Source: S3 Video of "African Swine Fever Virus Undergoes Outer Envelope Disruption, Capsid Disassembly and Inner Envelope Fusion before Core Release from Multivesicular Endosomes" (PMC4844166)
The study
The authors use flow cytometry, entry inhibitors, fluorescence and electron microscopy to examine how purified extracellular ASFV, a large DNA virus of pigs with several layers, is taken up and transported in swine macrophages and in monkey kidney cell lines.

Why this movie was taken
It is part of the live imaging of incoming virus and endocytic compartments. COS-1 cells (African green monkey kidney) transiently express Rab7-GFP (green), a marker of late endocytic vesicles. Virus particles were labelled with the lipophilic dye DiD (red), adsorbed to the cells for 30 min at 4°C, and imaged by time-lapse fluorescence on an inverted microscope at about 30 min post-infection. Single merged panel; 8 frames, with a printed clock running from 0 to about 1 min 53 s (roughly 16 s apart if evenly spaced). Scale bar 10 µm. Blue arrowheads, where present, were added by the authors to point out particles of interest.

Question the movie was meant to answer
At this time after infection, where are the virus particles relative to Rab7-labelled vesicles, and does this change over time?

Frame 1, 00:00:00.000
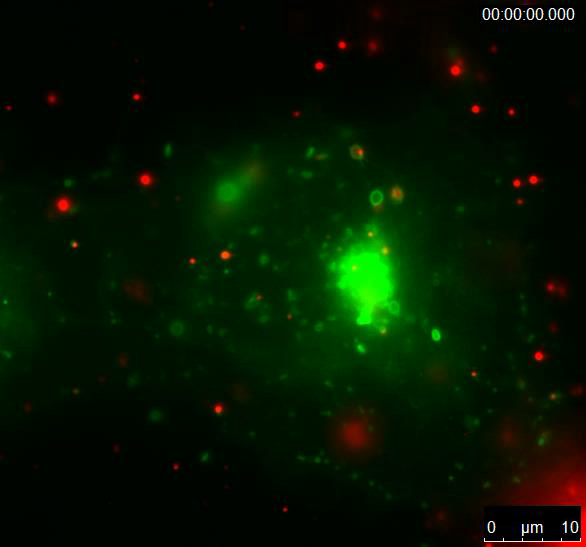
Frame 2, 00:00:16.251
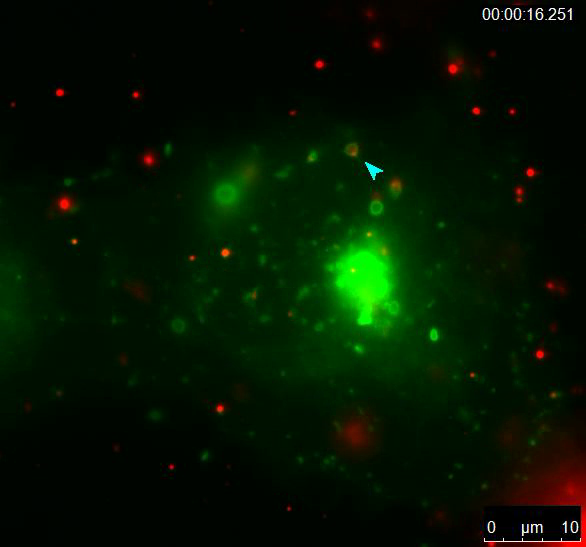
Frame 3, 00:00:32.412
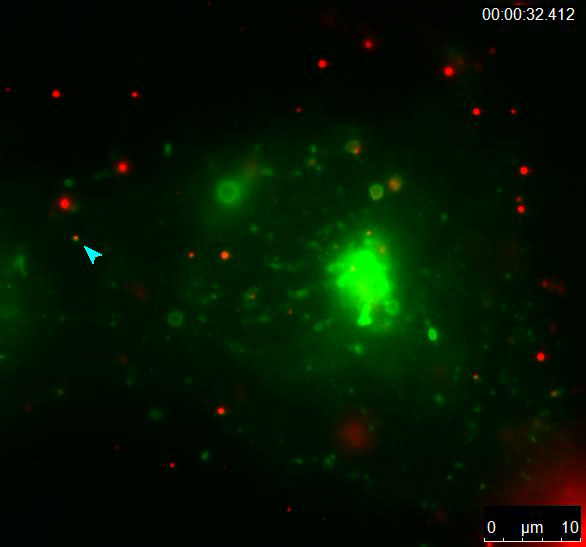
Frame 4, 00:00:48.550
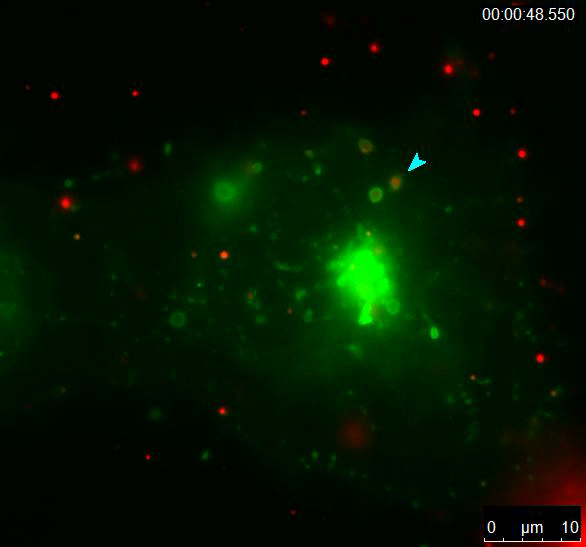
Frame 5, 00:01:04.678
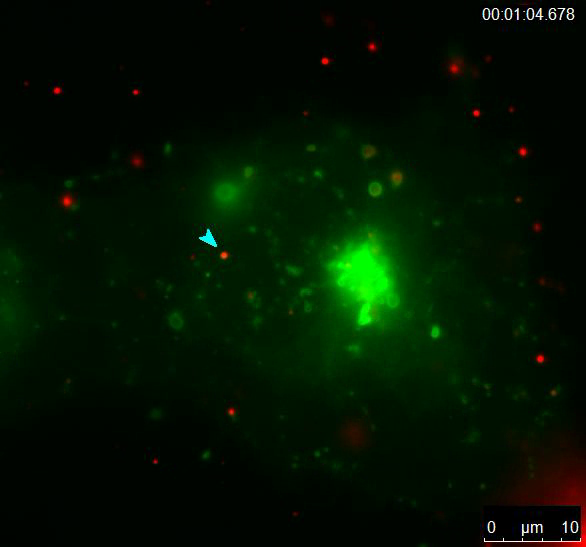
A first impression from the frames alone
Virus-derived DiD goes from a compact spot to a weak diffuse fill inside a Rab7 endosome. Frames: DiD is a sharp spot at the rim at 0 s, dims by 16 s, is sharp again at 32 s, then stays dull and diffuse. It falls to about a fifth by the end, while the neighbouring endosome and outer particles keep about half. Knowledge: the outer ASFV layers are thought to be removed in acidic late endosomes, and a lipid dye would leave with a disrupted envelope. Inference: this could be envelope disruption with dye dispersing into luminal membranes. Defocus plus bleaching is simpler, because the Rab7 rim also dims by about half and the spot had already faded and returned once.

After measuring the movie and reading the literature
Virus dye spot fades inside an already filled endosome
In one late endosome a bright virus-dye spot dims, partly returns and then fades, but the dye filling the rest of that endosome was there from the start and never brightens, so the movie gives no sign of dye spreading from the spot, and a particle moving out of focus while bleaching is the likelier, though untested, cause.

The tests that would settle the cause (a z-stack, a second virus label, raw channels, bafilomycin with dyed virus) cannot be run on these files. What follows separates what is seen from what is inferred.

African swine fever virus loses its outer envelope in acidic late endosomes, so a dye spot dissolving inside a Rab7 vesicle would be a live view of a step known from electron microscopy. In the one endosome named, the spot does fade: its peak goes 186, 111, 129, 72, 54, 45, 40, 24, and total red falls to 0.19. It is the only 1 of 23 tracked objects to lose compactness, which counts in favour of something particular happening there. Its loss of brightness is not particular: 5 of 23 fall to a fifth or less, one of them a compact particle outside the green cell.

The claimed conversion is not seen. About two thirds of the endosome's red is already disc-like at frame 1. The fill opposite the spot only declines. In both intervals where the spot dims most, the fill matches or falls below the no-transfer prediction and lies well below the transfer prediction: 39.1 against 55-56, and 32.0 against 42-45. This speaks against spreading within the endosome, not against dye leaving it or being quenched. The spot also partly returns at frame 3.

The likeliest cause is inferred: a particle changing depth, plus bleaching. Two other particles here come into focus during the movie. In the other movies, broadening with total signal kept occurs in 31 of 119, 3 of 17 and 7 of 57 tracks, and 29 of these 41 recover; one S4 example was inspected by eye. These counts are automatic. Against this reading: our spot does not come back after frame 3, its total is not kept, no main-movie track met the same rule, bleaching at the neighbour's rate is far too slow, and the field as a whole stays in focus. I therefore put it at 65%, with envelope disruption at 10%.

The source paper uses these movies for colocalization. Envelope loss is shown by EM and blocked by bafilomycin, and a correlated Rab7 endosome contains disrupted-looking particles. The arrowed S4 endosome, probably that one, stays a single bright blob. Published DiD studies control for focal changes with a second colour and report punctate dye after endosomal fusion.

Left over is the diffuse dye already present in two enlarged Rab7 endosomes of this cell. Its source is untested.

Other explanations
1. Whole-endosome defocus plus bleaching, about 12%. For: E1 green ring flattens by frames 7-8 and green total halves. Against: ring sharpness 0.069 and 0.064 at frames 2 and 4 versus 0.070 at frame 1 while the spot changes. Red and green appear not simultaneous (red disc displaced +8 then -11 px from the bright ring), so this control is imperfect.
2. Envelope disruption or lipid mixing on camera, about 10%. For: correct compartment; E1 is the only 1 of 23 tracks to lose compactness; the paper's EM shows envelope loss in late endosomes. Against: spot partly returns at frame 3; fill does not gain. Loss of dye from the endosome, or quenching, would evade the fill test.
3. Spot leaves the endosome, or an unusually fast-bleaching or degraded particle, about 13%. For: spot lies at the rim at frame 3; 4 other tracks lose as much total. Against: no departing spot within 35 px in any frame (the extra frame 2 detections lie on the arrowhead; frames 7-8 show E2).
The fill itself has no settled source: earlier dye spread, unresolved particles or vesicles, free dye or autofluorescence. GFP bleed-through is unlikely, since the red disc can be displaced from the green ring.

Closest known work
Nearest: PMC4844166 (source; passages and figures opened): same virus, dye and compartment; envelope disruption shown by EM, not by dye movement. What is left as new: only the unreported loss of one spot and a diffuse DiD fill in a few Rab7 endosomes, both unexplained.
PMC3974867 (passages opened): DiD-labelled influenza; lipid mixing with endosomes gives a DiD rise over minutes, with a second virus colour to control focal changes. Differs: no rise and no second label here.
PMC10510587 (passages opened): after virus fusion with endosomes DiD stays localized and punctate. Differs: smaller viruses, fusion rather than outer-envelope rupture.
PMC3486801 (passages opened): ASFV capsid protein absent from late endosomes, fixed cells.
PMC8820605 (passages opened): ASFV and endosomal proteins; no DiD imaging in passages read.
PMC7411951, PMC3297528: search results only, not opened.

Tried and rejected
Transfer of the spot's flux into the fill: against in 2 of 2 intervals. Field-wide focus loss: not seen. Bleaching at E2's rate alone: does not explain the spot for offsets 20-115; the offset itself is poorly constrained. Brightness loss as an E1-specific sign: rejected, 5 of 23. Departing spot: none found. Same broadening rule in the main movie: 0 of 19, so the reversible events come from other movies only. First tracking list included the printed clock; those tracks were dropped. In S4, 7 of 47 tracks dipped below 0.7 in frames 10-15, so the inspected particle is not unique.

